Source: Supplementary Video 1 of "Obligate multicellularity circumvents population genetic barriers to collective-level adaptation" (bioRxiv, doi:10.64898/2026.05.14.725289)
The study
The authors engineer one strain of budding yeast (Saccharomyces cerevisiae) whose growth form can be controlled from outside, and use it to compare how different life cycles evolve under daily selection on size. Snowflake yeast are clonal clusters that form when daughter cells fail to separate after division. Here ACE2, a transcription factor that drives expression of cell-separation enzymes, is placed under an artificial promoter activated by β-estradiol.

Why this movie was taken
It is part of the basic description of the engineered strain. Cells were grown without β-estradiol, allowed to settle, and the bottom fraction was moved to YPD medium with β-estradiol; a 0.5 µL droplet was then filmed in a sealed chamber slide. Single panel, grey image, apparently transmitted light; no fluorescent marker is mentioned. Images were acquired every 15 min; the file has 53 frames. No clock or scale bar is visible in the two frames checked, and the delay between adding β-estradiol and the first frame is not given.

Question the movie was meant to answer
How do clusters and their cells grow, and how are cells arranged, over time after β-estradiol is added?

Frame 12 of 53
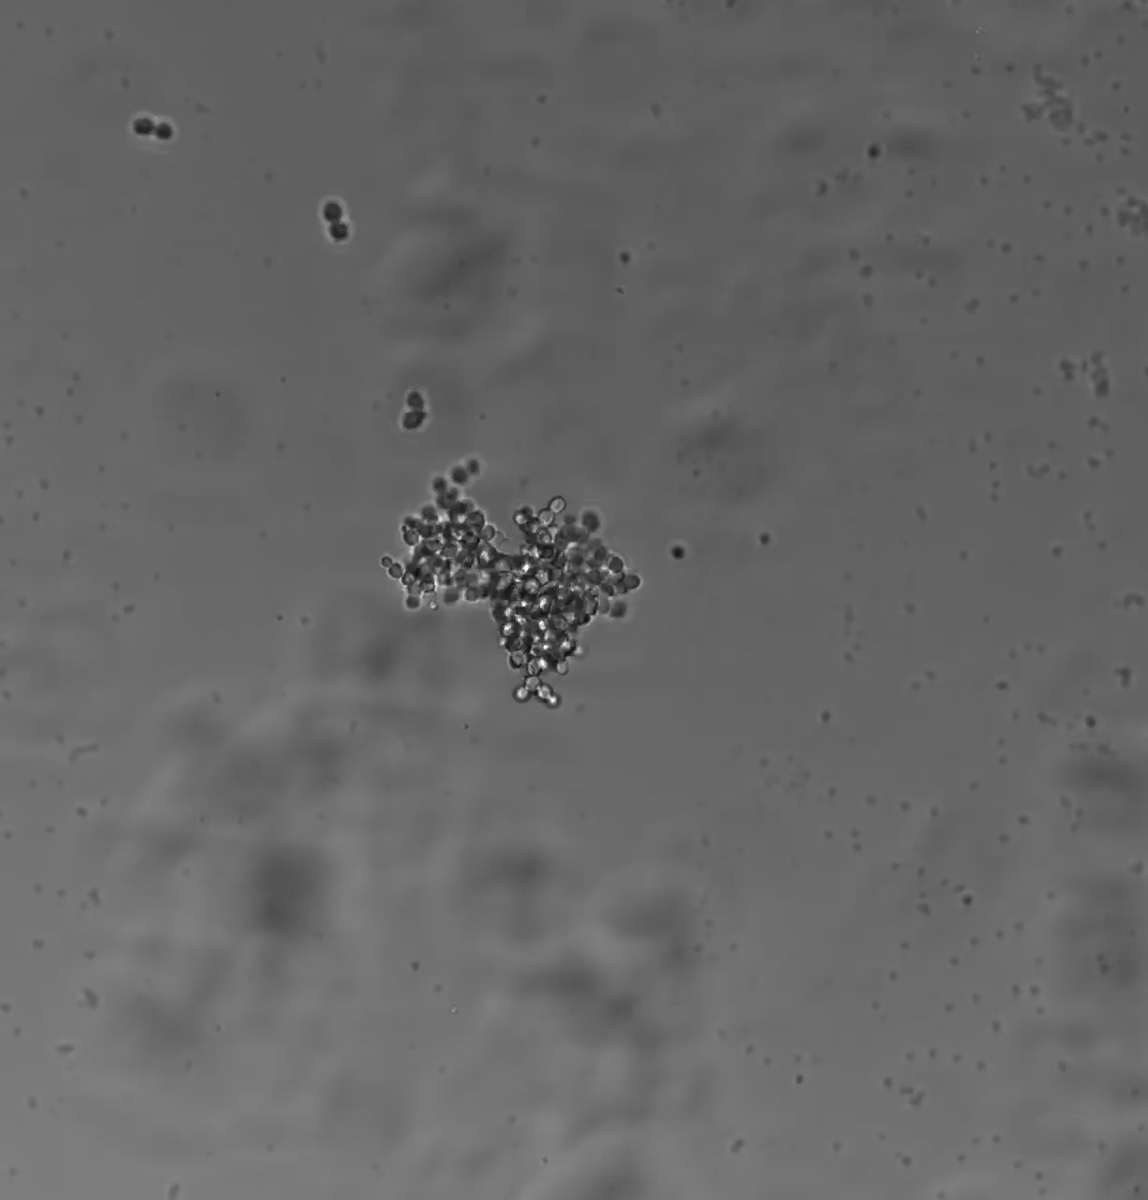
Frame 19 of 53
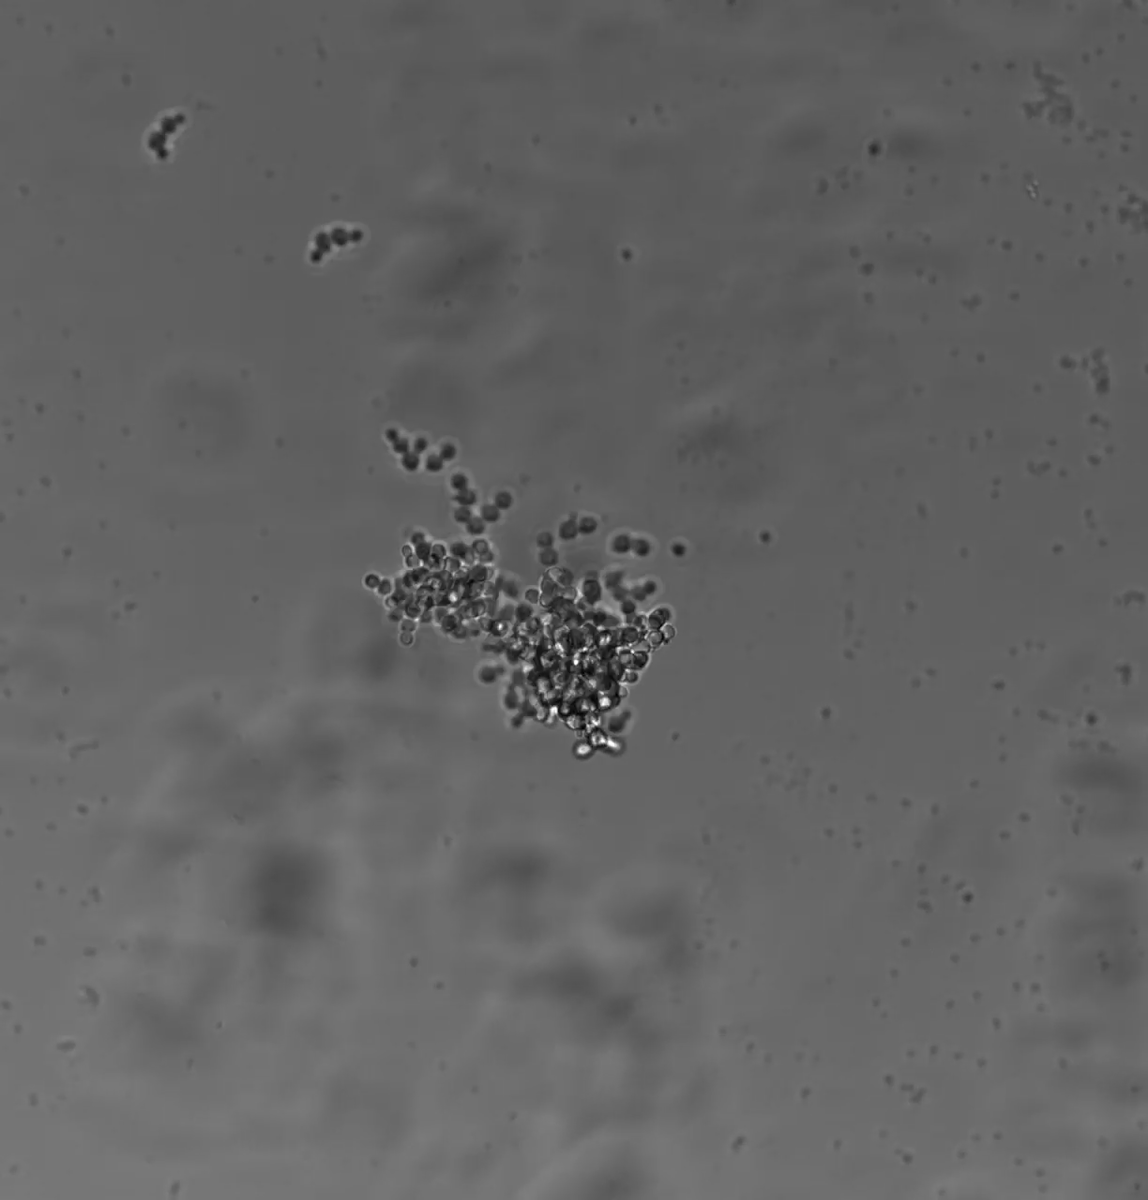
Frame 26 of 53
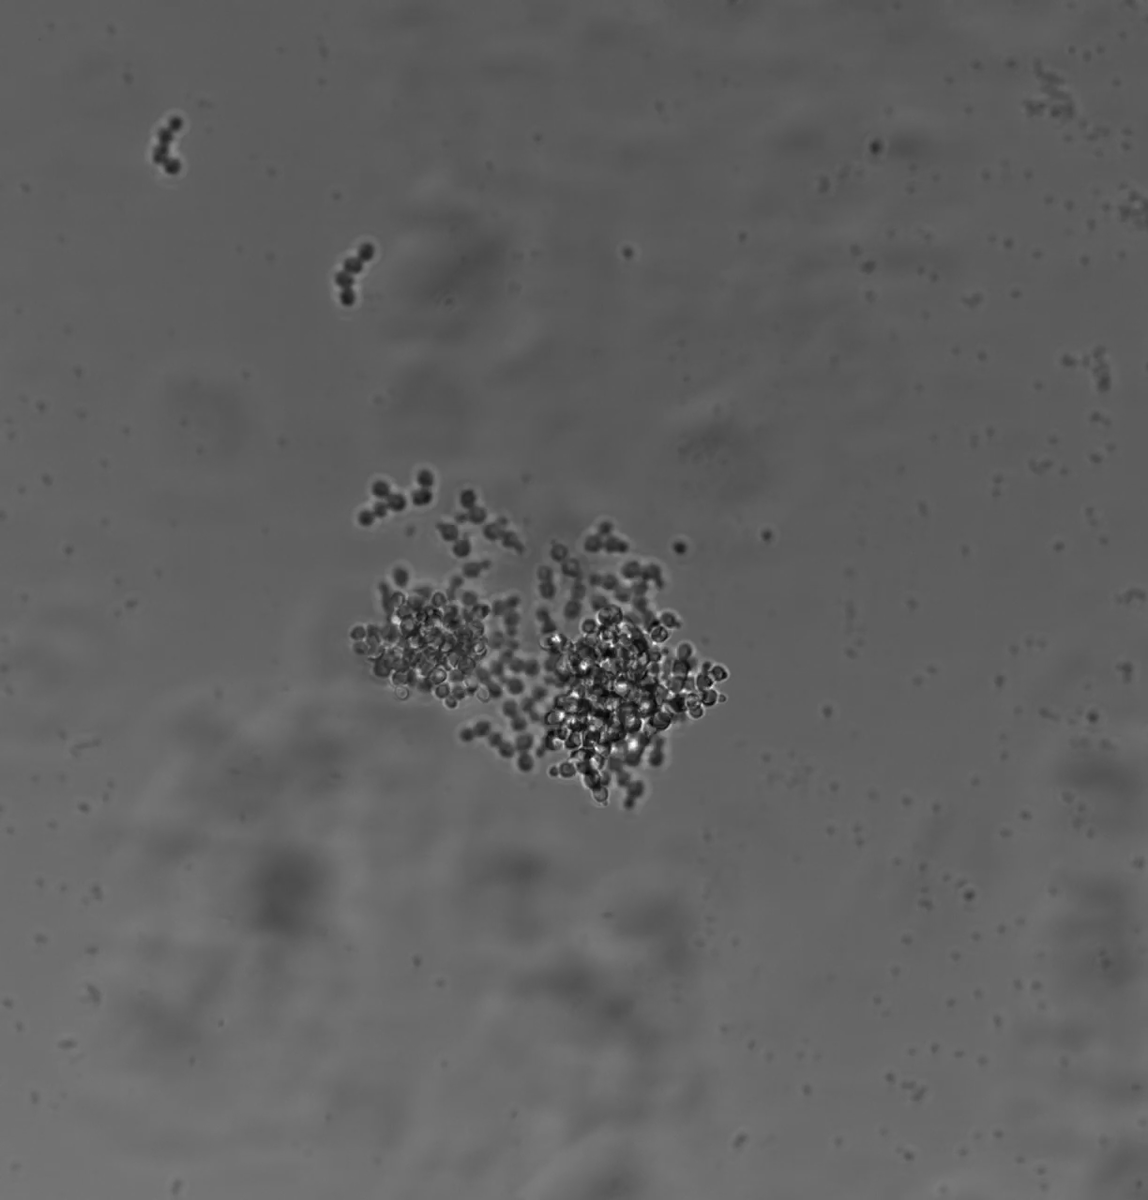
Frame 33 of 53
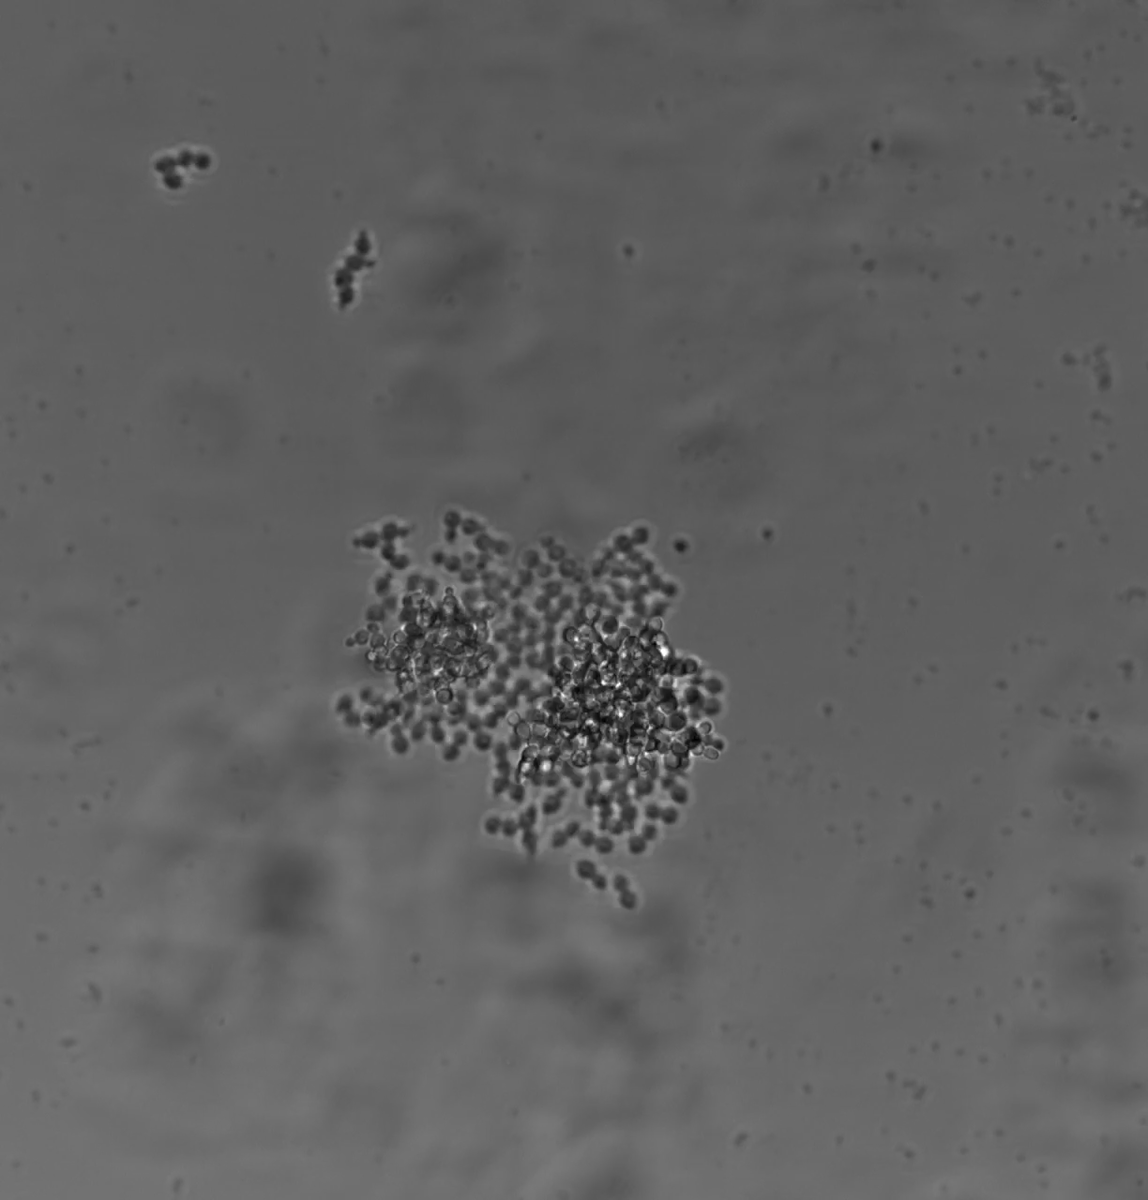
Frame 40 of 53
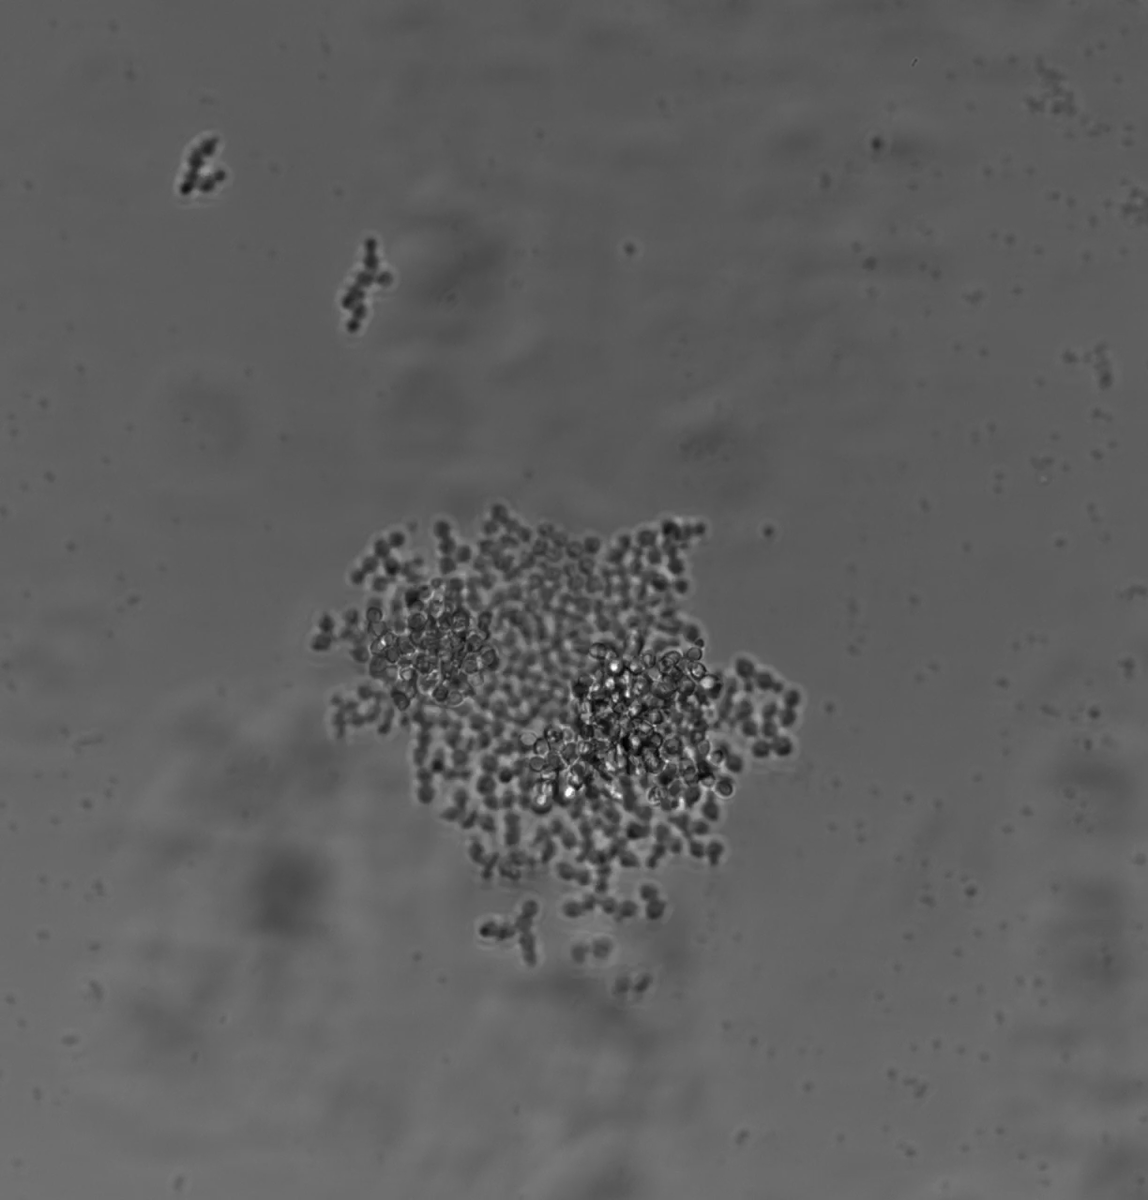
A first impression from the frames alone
Isolated families stay joined through two rounds of budding while the crowded cluster sheds continuously. Frames: the two distant pairs grow to four and then about seven to eight cells each. No cell leaves either family, although their joints bend and the chains re-fold. In the same droplet the cluster sheds pairs and groups for hours. Established: Ace2-driven septum digestion acts cell by cell from the daughter side and should not need neighbours, whereas snowflake clusters without Ace2 can fracture under internal crowding. Inference: enzymes may weaken a link without breaking it, so that final parting needs a push from crowded neighbours. Alternatives are ACE2 induction that varies between lineages, inducer-insensitive variants, or release that is mainly mechanical. Only two families are fully traceable, so chance is possible.

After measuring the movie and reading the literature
Small induced yeast families stay joined
Two of two isolated yeast families grew from two cells to about eight without losing a cell in medium meant to make them separate, and so did not break in any of three other small groups followed, but one movie cannot tell whether their gene switch was too weak or whether a push from neighbours was missing.

No test in this movie can separate the possible causes. There is no uninduced control, no reporter of ACE2 or of its enzymes, no shear test and no second movie. What follows is a count of what is seen, then inference.

Snowflake yeast stay together because daughters do not digest the septum that joins them to their mothers. Here beta-estradiol should turn on ACE2 and let daughters go. In the same droplet a large cluster loosens into a sheet, while 2 of 2 distant pairs grow to about seven or eight bodies and lose none by frame 53. A stricter segmentation does cut both families in some late frames, but the zoomed images show no gap. The right chain turns by up to 49 degrees per frame while its joints change by 6-7 degrees rms; clear folding is seen in 1 of 4 joints measured.

Three further small groups could be followed, and 3 of 3 did not break while traceable. A pair near the cluster grew to four cells, was touched by shed cells from frame 18 and stayed joined to about frame 34. A branched group that left the sheet remained one body at frames 41-52, and a free pair reached about four joined bodies by frame 53, the latter by eye. These five groups were chosen because they could be traced, and links within a family are not independent.

The counts cut both ways. Contact did not break the near family, against a weak-push idea. But the two cluster-born groups stayed joined once free, as a need for pressure predicts, and this counts against responsive cluster lineages versus unresponsive isolated ones.

I still favour incomplete ACE2 output, at about 45%. The source paper's Supplementary Figure 1 legend says induction alone left a substantial fraction of groups intact, and its cultures were shaken; the image itself could not be opened. Against this, induced tetraploids shrink strongly. A need for a push stands at about 20%, and ordinary fracture of large clusters at about 20%: the nearest paper opened, PMC12855194, shows ace2-null clusters releasing small propagules without induction.

What is left as new is narrow: the time course of two isolated and three other small families under ACE2 induction, which the passages and figures read do not describe. With about 6 h per doubling and about 10 older links, chance and delay remain possible. Gentle shear on induced and uninduced isolated families, with a CTS1 reporter, would decide.

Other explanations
(1) First reader's reading: links are weakened and final parting needs a push. About 20%, raised after a check. For: 5 of 5 traceable small groups, including 2 that left the cluster, lost nothing once free; one left-family joint folds. Against: contact did not break the near family (1 of 1); intact groups reported in the source's induced cultures; three of four joints stiff. No force or septum state was measured. 
(2) Mostly ordinary snowflake fracture plus spreading, with little Ace2 effect. About 20%. For: uninduced ace2-null clusters in Y55 background shed small propagules in time-lapse (PMC12855194); small families carry little strain, so all 5 would stay joined. Against: extensive dispersal of the sheet (indicative only); no uninduced movie here. 
(3) Chance or delay: few families, about 6 h doubling, unknown inducer delay, sealed 0.5 uL drop. About 13%. For: only about 10 older links, correlated; the free pair (c) had one. Against: release from the cluster from about frames 14-20 in the same droplet. 
(4) Already separate but lying together in still liquid. About 2%. Against: branched shapes keep together while tumbling for hours.

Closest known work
NEAREST: PMC12855194 (opened in passages): isogenic ace2 loss-of-function Y55 yeast show large and small groups; time-lapse shows large clusters releasing single-cell propagules; static culture shifts toward small groups. Same: background, large clusters shed. Differs: no ACE2 induction; its propagules stop dividing after 2-3 h, whereas these families reach about 8 bodies. Left as new: only the time course of individual small families under ACE2 induction, n = 2 isolated plus 3 others. 
PMC4309424 (opened in passages): ace2 loss gives snowflakes, tension rises as clusters grow, one functional ACE2 copy restores single cells. Differs: constitutive ACE2, no transition followed. 
PMC6181423 (opened in passages): Amn1 lowers Ace2 and septum enzymes, cells stay attached by undegraded septum. Differs: natural strain, no induction. 
PMC3153487 (opened in passages): natural clumps by incomplete separation; non-clumpy cells sonicated before counting. Differs: no single-family movie. 
PMC4176152 (opened in passages): LexA-ER-AD system with one to eight boxes; no ACE2; the passage read gave no variability figure for one box at 20 nM. 
PMC10611430 and PMC13278735: seen in search only, not opened.

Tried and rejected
Late splits of both families under a strict threshold: rejected after zooms and a permissive threshold. Fragment counts as a release rate per link: rejected, the method over-splits joined families. Apparent split of the near family at frames 24-26: it is the departure of a pair that arrived at frame 18. Two marginal pairs parting at frames 30-35: not called a family breaking or proof of unbound cells, since their link is not traceable. Automatic track of the free pair: lost after frame 39, replaced by visual following. General 'joints bend': reduced to 1 of 4 joints. My earlier verdict that cluster-born groups staying joined counts against the push idea was withdrawn: both ideas predict it. Some crops missed the target and were not used.

